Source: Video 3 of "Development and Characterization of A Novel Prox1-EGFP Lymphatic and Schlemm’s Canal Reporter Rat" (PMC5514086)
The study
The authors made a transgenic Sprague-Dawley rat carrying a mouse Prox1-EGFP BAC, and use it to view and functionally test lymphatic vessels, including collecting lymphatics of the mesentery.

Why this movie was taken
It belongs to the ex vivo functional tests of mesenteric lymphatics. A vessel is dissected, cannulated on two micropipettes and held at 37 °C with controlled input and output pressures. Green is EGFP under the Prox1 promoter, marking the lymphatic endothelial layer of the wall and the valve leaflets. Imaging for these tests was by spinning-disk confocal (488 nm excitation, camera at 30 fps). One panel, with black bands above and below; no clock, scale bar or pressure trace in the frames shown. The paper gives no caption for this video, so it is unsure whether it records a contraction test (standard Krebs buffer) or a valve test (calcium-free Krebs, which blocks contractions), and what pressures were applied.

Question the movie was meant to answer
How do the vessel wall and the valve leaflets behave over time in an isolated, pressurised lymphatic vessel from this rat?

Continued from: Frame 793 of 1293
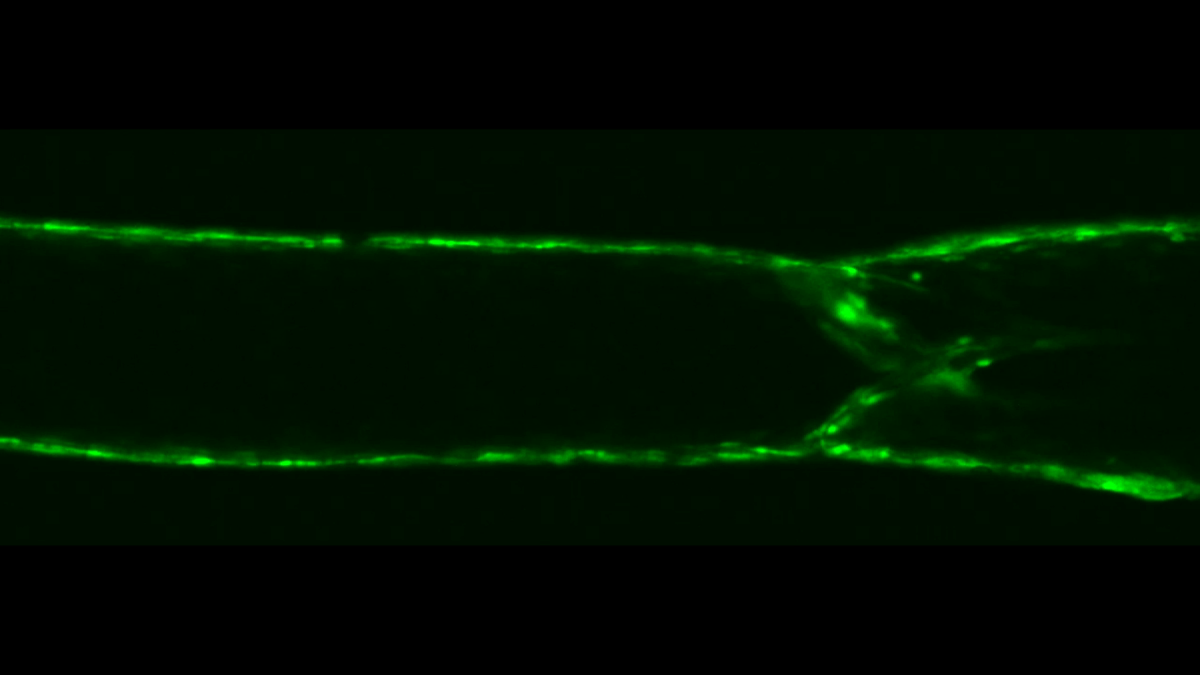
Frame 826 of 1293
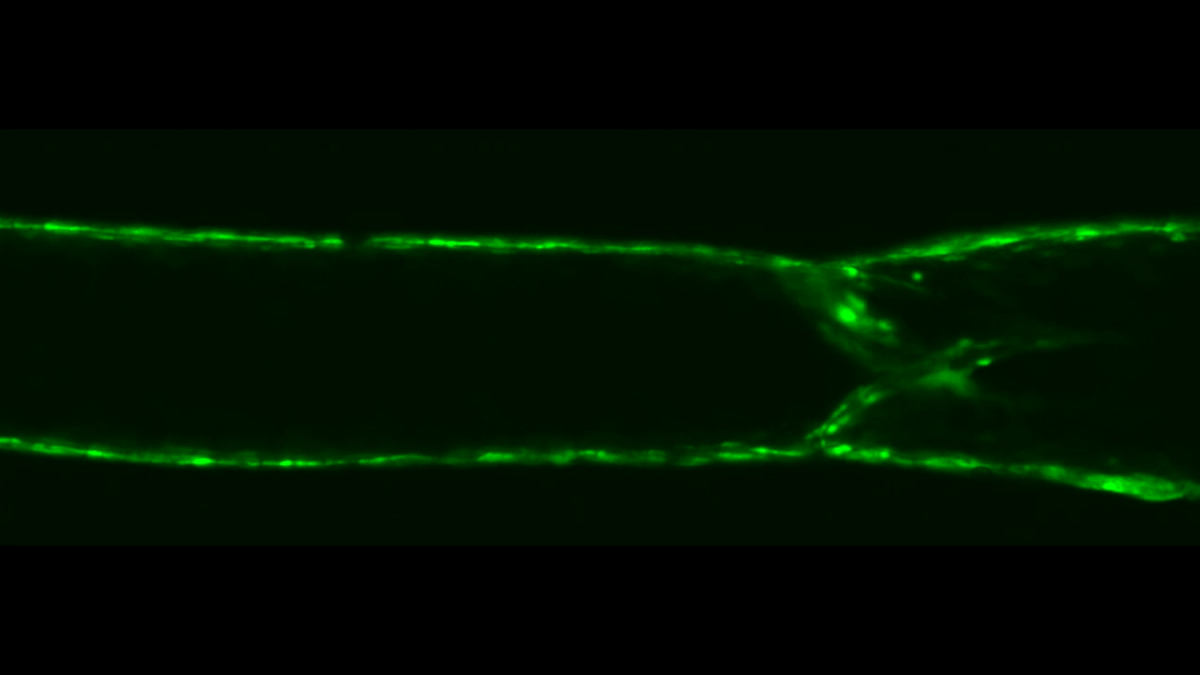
The closed valve keeps loading until almost the end of the interval, then starts to unload. The leaflet with the large bright cells shifts only a little further into the lumen, mostly early. The near-base part of the opposite leaflet keeps bowing toward the upstream side for nearly a second (at 30 fps), so there is no true hold. The sinus widens by another 0.5% or so over the same time while the upstream vessel stays slightly narrowed. Back-pressure is therefore probably still climbing, and the leaflets are keeping most of it from the upstream lumen.

The leaflets again stop without everting. They probably stretch until tension in their matrix cores and attachments balances the pressure behind them, so a growing load gives a growing bow.

In the last few frames both leaflets ease back, the opposite one more at its base, and the sinus begins to narrow while their middle portions still touch. Back-pressure has probably begun to fall before contact breaks.

The visible segment shows no contraction that could be holding the valve shut. A small leak through the seam or outside this plane would go unseen.

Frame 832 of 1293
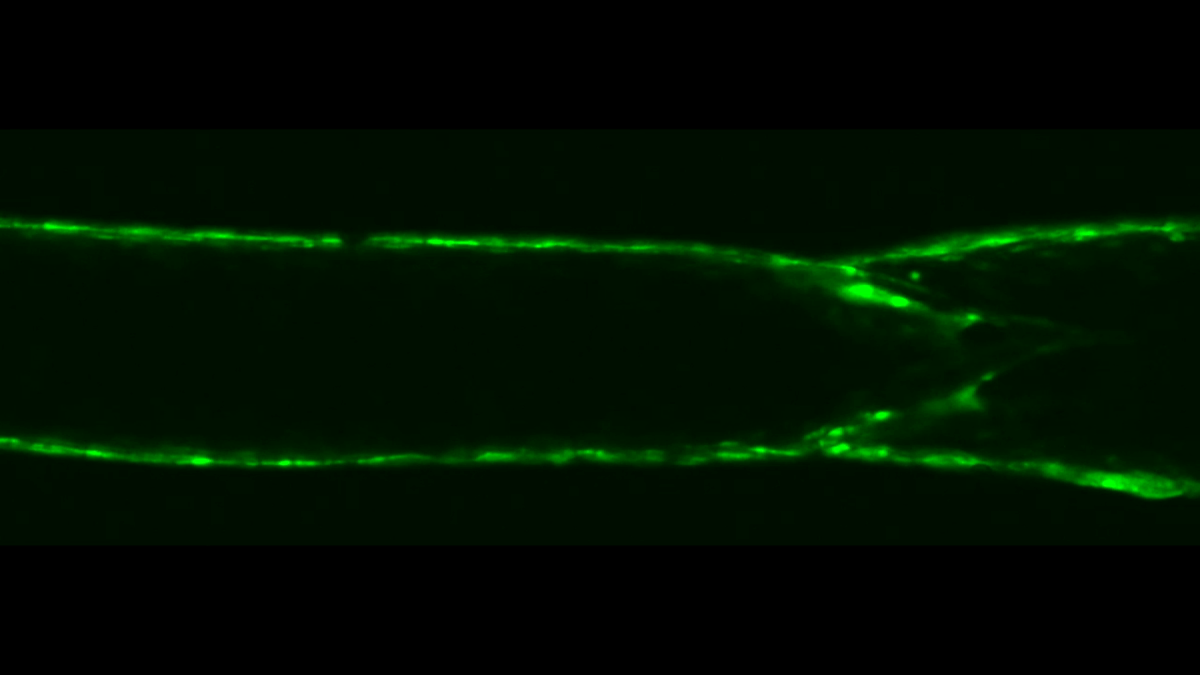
The valve snaps open a second time, and the loaded leaflets give back their stretch. Within about five frames (roughly 0.2 s at 30 fps) both swing toward their sinuses. Partway through, the opposite leaflet's steep near-base part has already flattened about three quarters of the way, while the leaflet with the large bright cells is a little over halfway, its hazy sheet still bulging into the lumen. Its spots then rejoin as two elongated cells.

The sinus narrows by about 1% during the same frames and the upstream vessel recovers a fraction of a percent, so the pressure that held the valve shut is dropping on the downstream side. This matches the first opening in speed and in wall movement; elastic recoil after a sudden loss of back-pressure, perhaps helped by forward flow, remains the best explanation. Slow closure followed by fast release fits outflow pressure raised gradually, then dropped once the valve has shut. The two openings are about 13 s apart, an interval a spontaneous rhythm could also produce, but contractions normally spread along these vessels, and no wall constriction is visible here.

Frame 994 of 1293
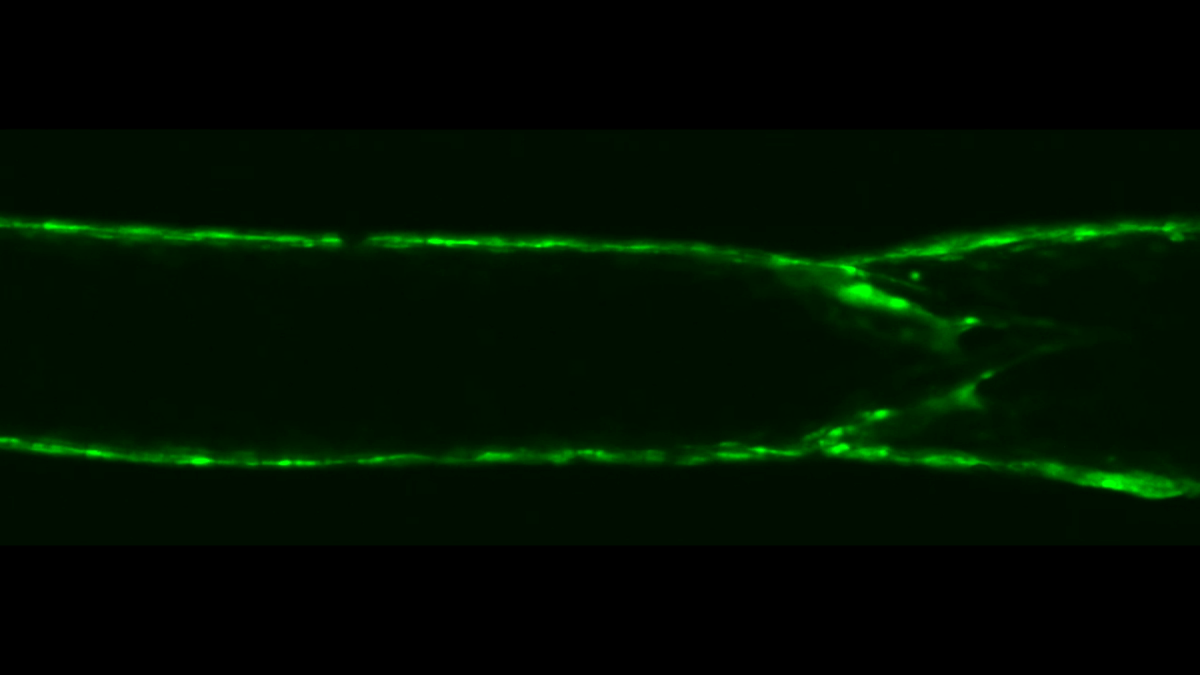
The valve overshoots its open pose, settles, and then starts creeping shut again. In about the first six frames (0.2 s at 30 fps) the leaflet with the large bright cells swings on toward its sinus and its sheet straightens, with the opposite leaflet following about half as far. Both return to rest within roughly the next 12 frames (0.4 s). The same happened after the first release, so the overshoot seems to be a regular part of opening; a brief forward surge after pressure release would explain it, and so would recoil that carries flexible leaflets past their resting shape.

The leaflets then stay almost still for about a second and a half. After that both creep inward with slowly gathering pace, the one with the large bright cells somewhat further, and by the end the gap between their labelled middle parts is a little under a tenth narrower than at the start. Such a late, gently accelerating drift fits outflow pressure rising again, still below the closing threshold, better than viscoelastic settling, which should slow with time.

The walls change by less than about 0.3%, which continues to favour a passive vessel.

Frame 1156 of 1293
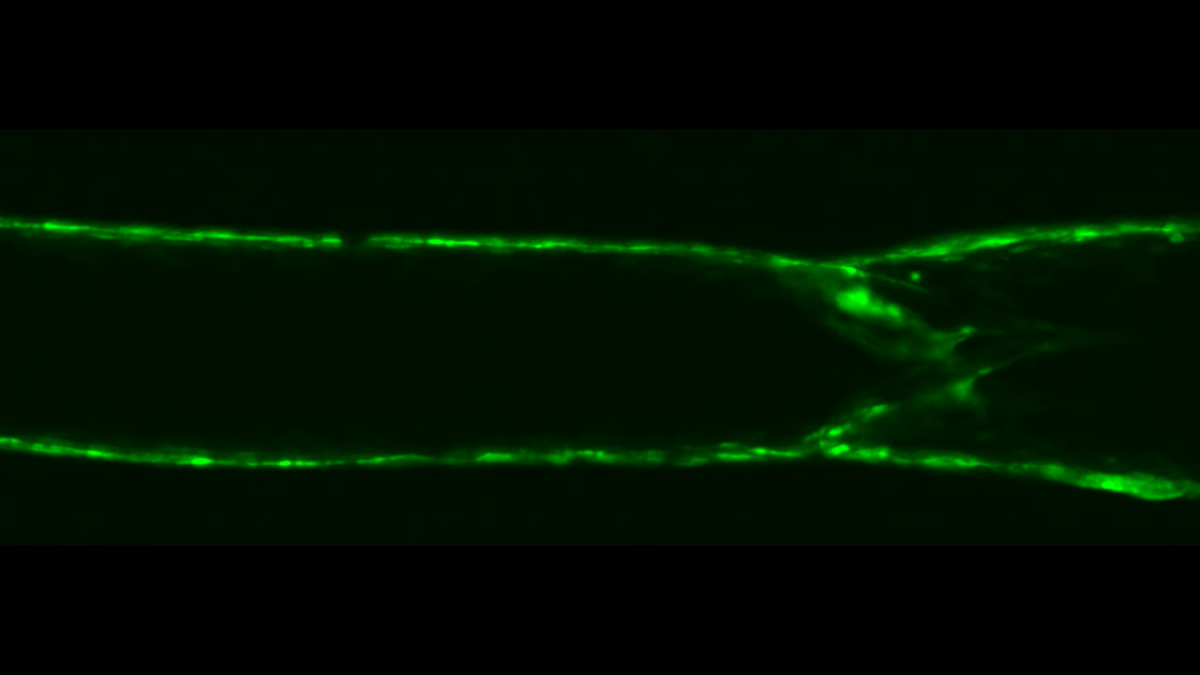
The valve has begun a third approach to closure, again with no visible contraction. Both leaflets creep inward through most of the interval, then quicken over the last 54 frames (about 1.8 s at 30 fps), fastest at the end. The leaflet with the large bright cells moves further: its hazy sheet bows farther into the lumen and the bright cells start to lose their elongated outline, as it probably tilts through focus again. The opposite leaflet makes a smaller but clear shift, and the gap between the labelled middle parts narrows by about a quarter. A dark passage remains.

The acceleration continues the drift seen in the interval before and again fits rising back-pressure, since settling alone should slow with time. The partly closed pose comes about 11 s after release, as in the previous cycle, suggesting a similar pressure ramp, although regular contractions outside the field could also keep such time.

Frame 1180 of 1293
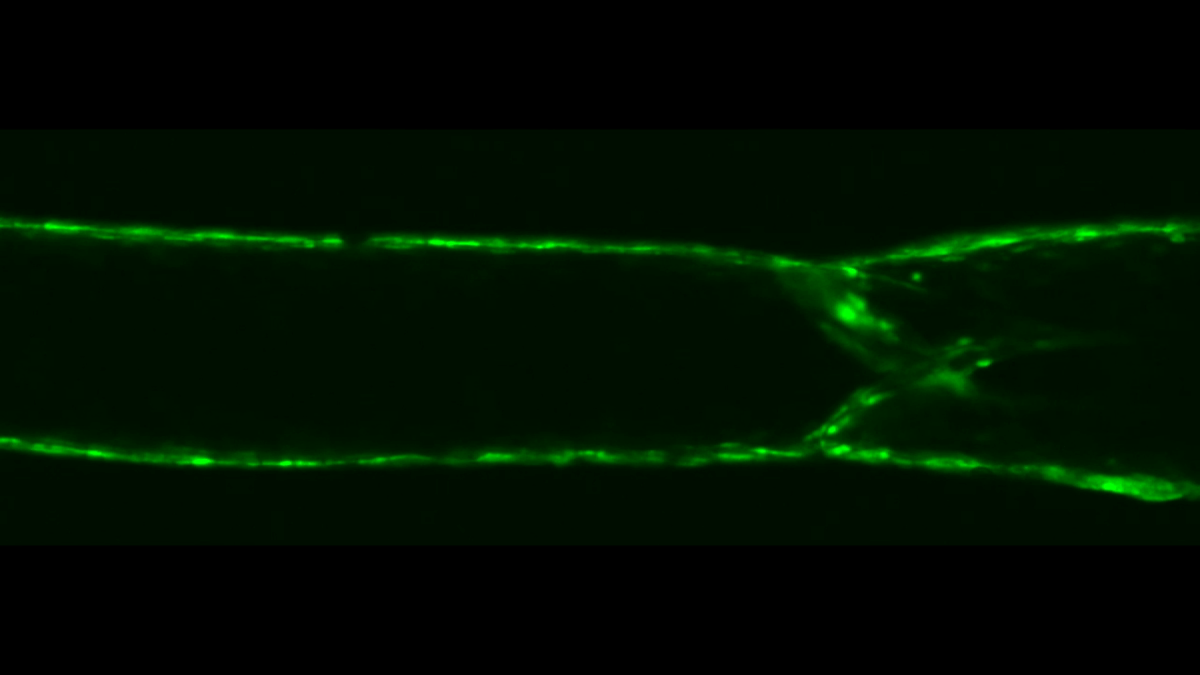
The valve closes a third time and starts to carry load, in the same way as before. Both leaflets swing inward together and without pause over about 20 frames (0.7 s at 30 fps). The sheet of the leaflet with the large bright cells meets the thin edge of the opposite leaflet within about 10 to 15 frames, removing the dark passage in this plane, while the opposite leaflet's near-base part steepens and bows upstream throughout. The bright cells of the first leaflet split into spots as it tilts.

As the gap shuts, the sinus widens by about 0.6% and the upstream vessel narrows by about 0.2%. Before this, both had been slowly widening together. The seal is therefore probably taking hold: once backflow through the gap is choked off, nearly the whole pressure difference falls across the leaflets, and the upstream lumen is cut off from the rising outflow pressure.

Contact comes about 11 s after release, as in the previous cycle. Three matching closures, each with opposite wall changes on the two sides of the valve, favour a repeated pressure ramp on a passive vessel, although only a pressure trace could exclude rhythmic contractions elsewhere.

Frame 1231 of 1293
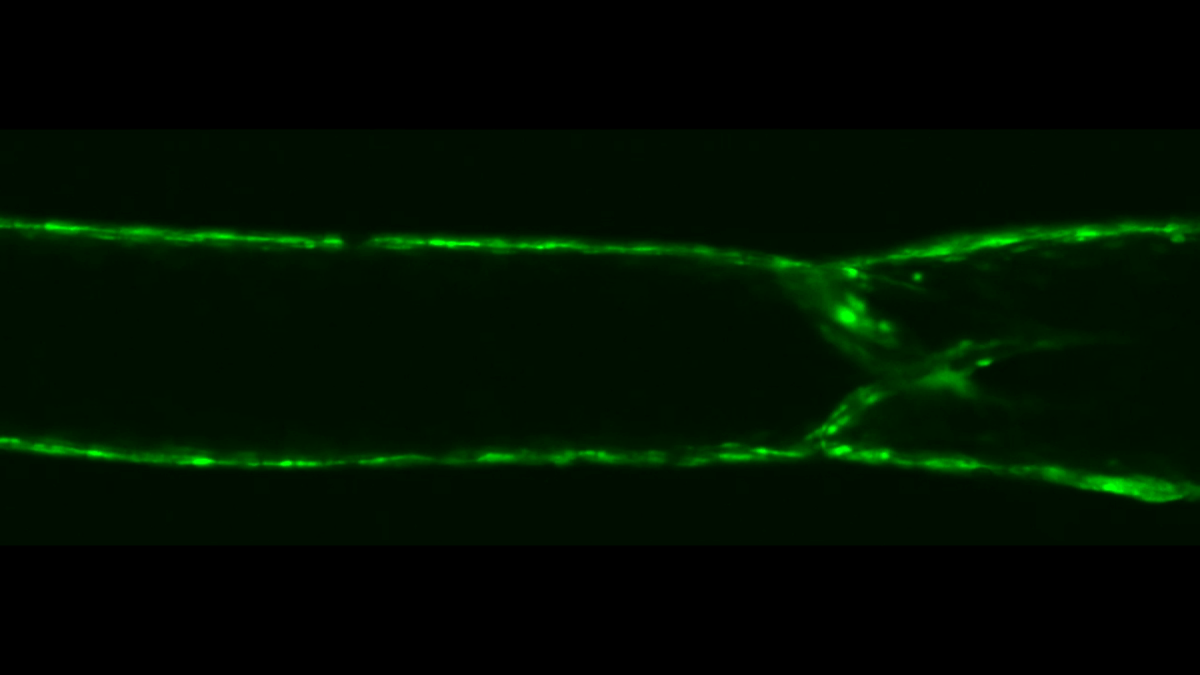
The closed valve goes on taking up load almost to the end of the interval, and then begins to unload. The leaflet with the large bright cells shifts slightly further into the lumen, mostly early, while the near-base part of the opposite leaflet keeps bowing toward the upstream side for about 1.5 s (at 30 fps). The sinus widens by a further 0.6 to 0.9% over the same time, and the upstream vessel stays slightly narrowed. Outflow pressure is therefore probably still rising against a valve that holds most of it back, and tension in the leaflets rises with it without prolapse.

In the last few frames, both leaflets ease back, the opposite one most clearly at its bend, while their middle portions remain in contact. The sinus narrows at the same moment, so back-pressure has probably started to fall, letting the stretched leaflets recoil before they separate. The shift is small, but it comes about 13 s after the second release began, matching the earlier cycle. No contraction of the visible wall accompanies any of this.

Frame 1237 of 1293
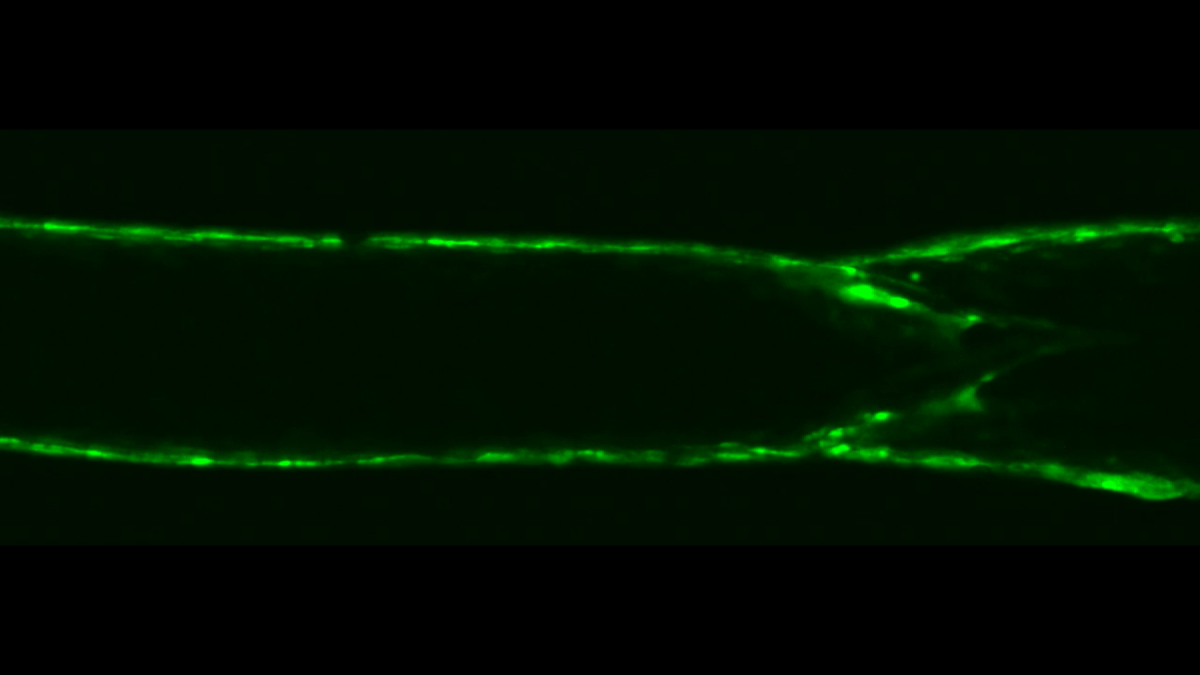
The valve springs open a third time, and the small easing I saw just before now reads as the first unloading of the leaflets. Within about five frames (roughly 0.2 s at 30 fps) they separate and swing toward their sinuses. About halfway through, the opposite leaflet's near-base bend has flattened by nearly two thirds, while the free part of the leaflet with the large bright cells is a little under halfway back, its hazy sheet still in the lumen. Its spots then rejoin as two elongated cells, so the tilt reverses again.

The sinus loses about 1% of its width as the leaflets part, and the upstream vessel regains a trace. Load therefore falls before contact breaks, and stored stretch, probably helped by forward flow, then parts the leaflets. The delay between the two leaflets is small, a frame or two at most, so it is only a hint of a lasting difference in shape or compliance; each leaflet's base also simply moves before its free part.

The openings come about 13 s apart, each with the same sinus recoil. This fits repeated ramps of outflow pressure ending in a sudden drop, though contractions outside the field are not excluded.

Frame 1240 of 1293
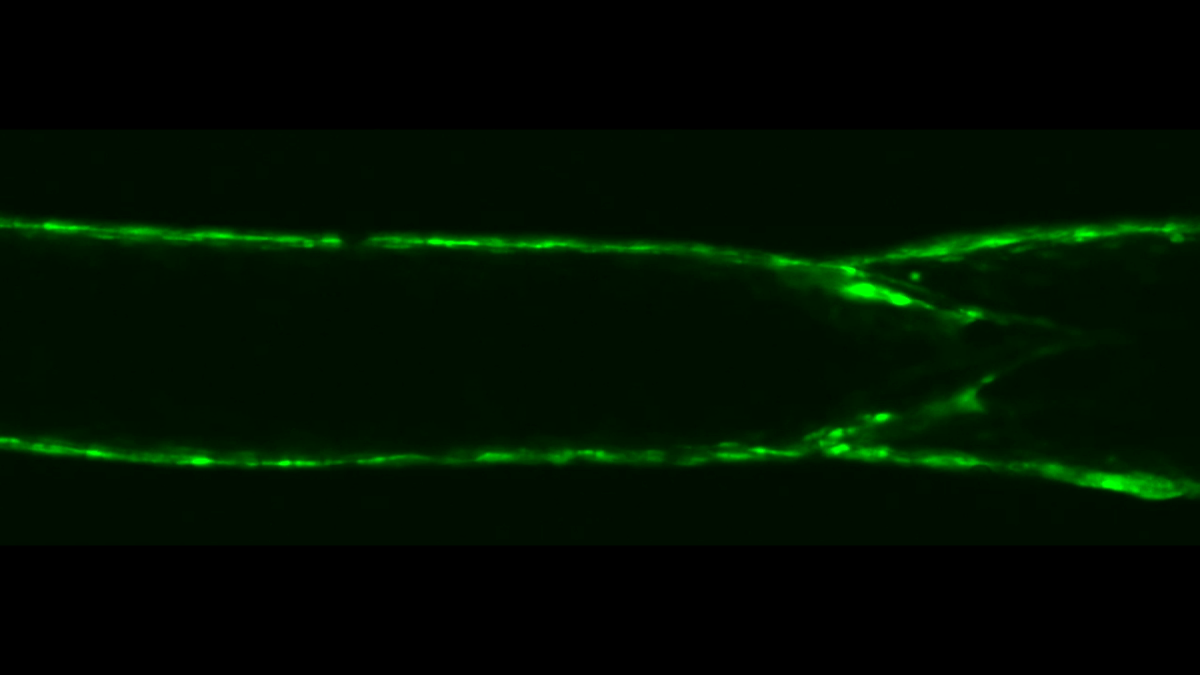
The valve completes its third opening, with one leaflet giving up the last of its displacement. Over three frames (0.1 s at 30 fps), the leaflet with the large bright cells moves further toward its sinus. Its base stays fixed and the shift grows toward the free part, so the leaflet swings and straightens about its attachment. The hazy sheet thins toward a sharper line, as expected if it turns edge-on again. The opposite leaflet moves only slightly, and the gap between their labelled middle parts widens by about a tenth.

The pose at frame 1237 was therefore not the end of this leaflet's travel; it has now passed the resting position it took up after the first two releases. The same late swing followed both of those, and both times it turned out to be an overshoot. Recoil with a brief forward flow pushing the leaflet outward would explain it. Whether it sags back again cannot be judged yet. The vessel walls and the small body hardly move, so the visible vessel remains passive.

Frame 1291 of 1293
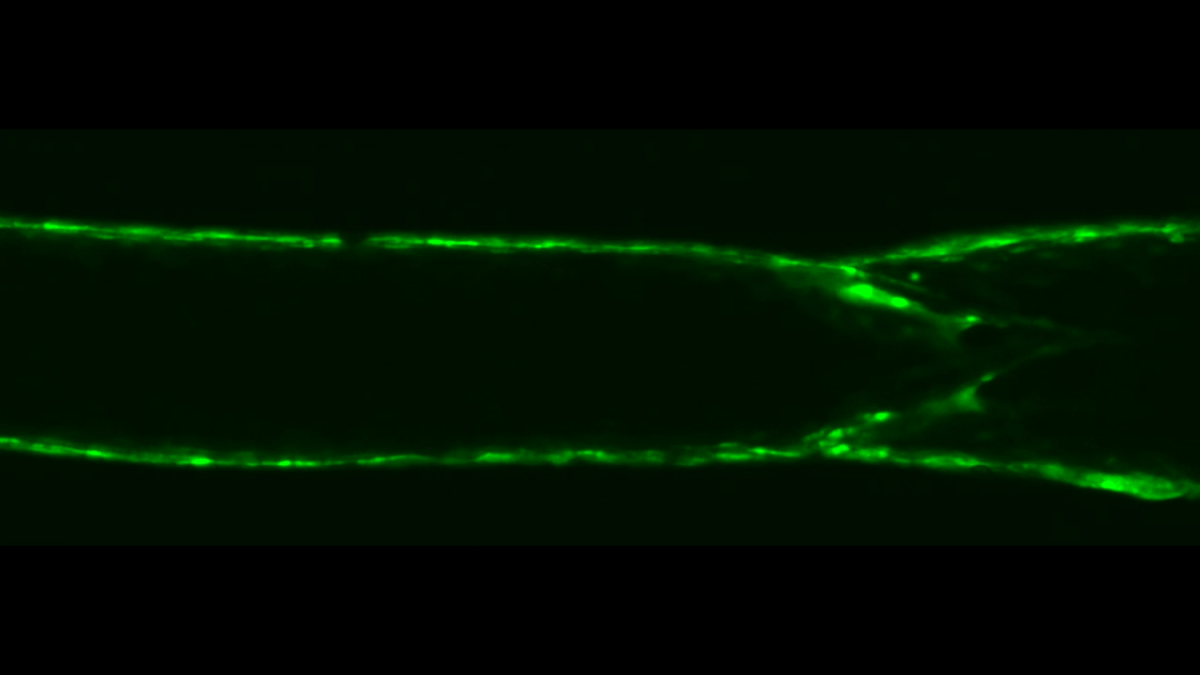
The valve settles into its open resting pose, and the leaflet with the large bright cells turns out to have overshot again. It eases back toward the lumen mostly within the first 9 to 12 frames (0.3 to 0.4 s at 30 fps), then barely moves for the last second or more. Its base stays fixed and the hazy sheet at its bend returns, as expected if it folds or tilts again, while the opposite leaflet moves back only a little. Frame 1240 therefore caught this leaflet beyond its resting position, as at frame 442.

A brief forward surge after pressure release probably pushed it outward, and it sagged as flow faded. The overshoot has followed all three releases with nearly the same size and duration, so it belongs to this valve's opening under these conditions.

The movie ends with the valve open after three similar closures and releases, and with walls that never visibly contract. Each closure came with a widening sinus and a slightly narrowing upstream vessel, and each release reversed both. That best fits a passive vessel under repeated outflow-pressure ramps. It also matches the study's description of its valve closure test, in which output pressure is raised slowly until the valve closes, three times, although the pressures reached here are not shown.

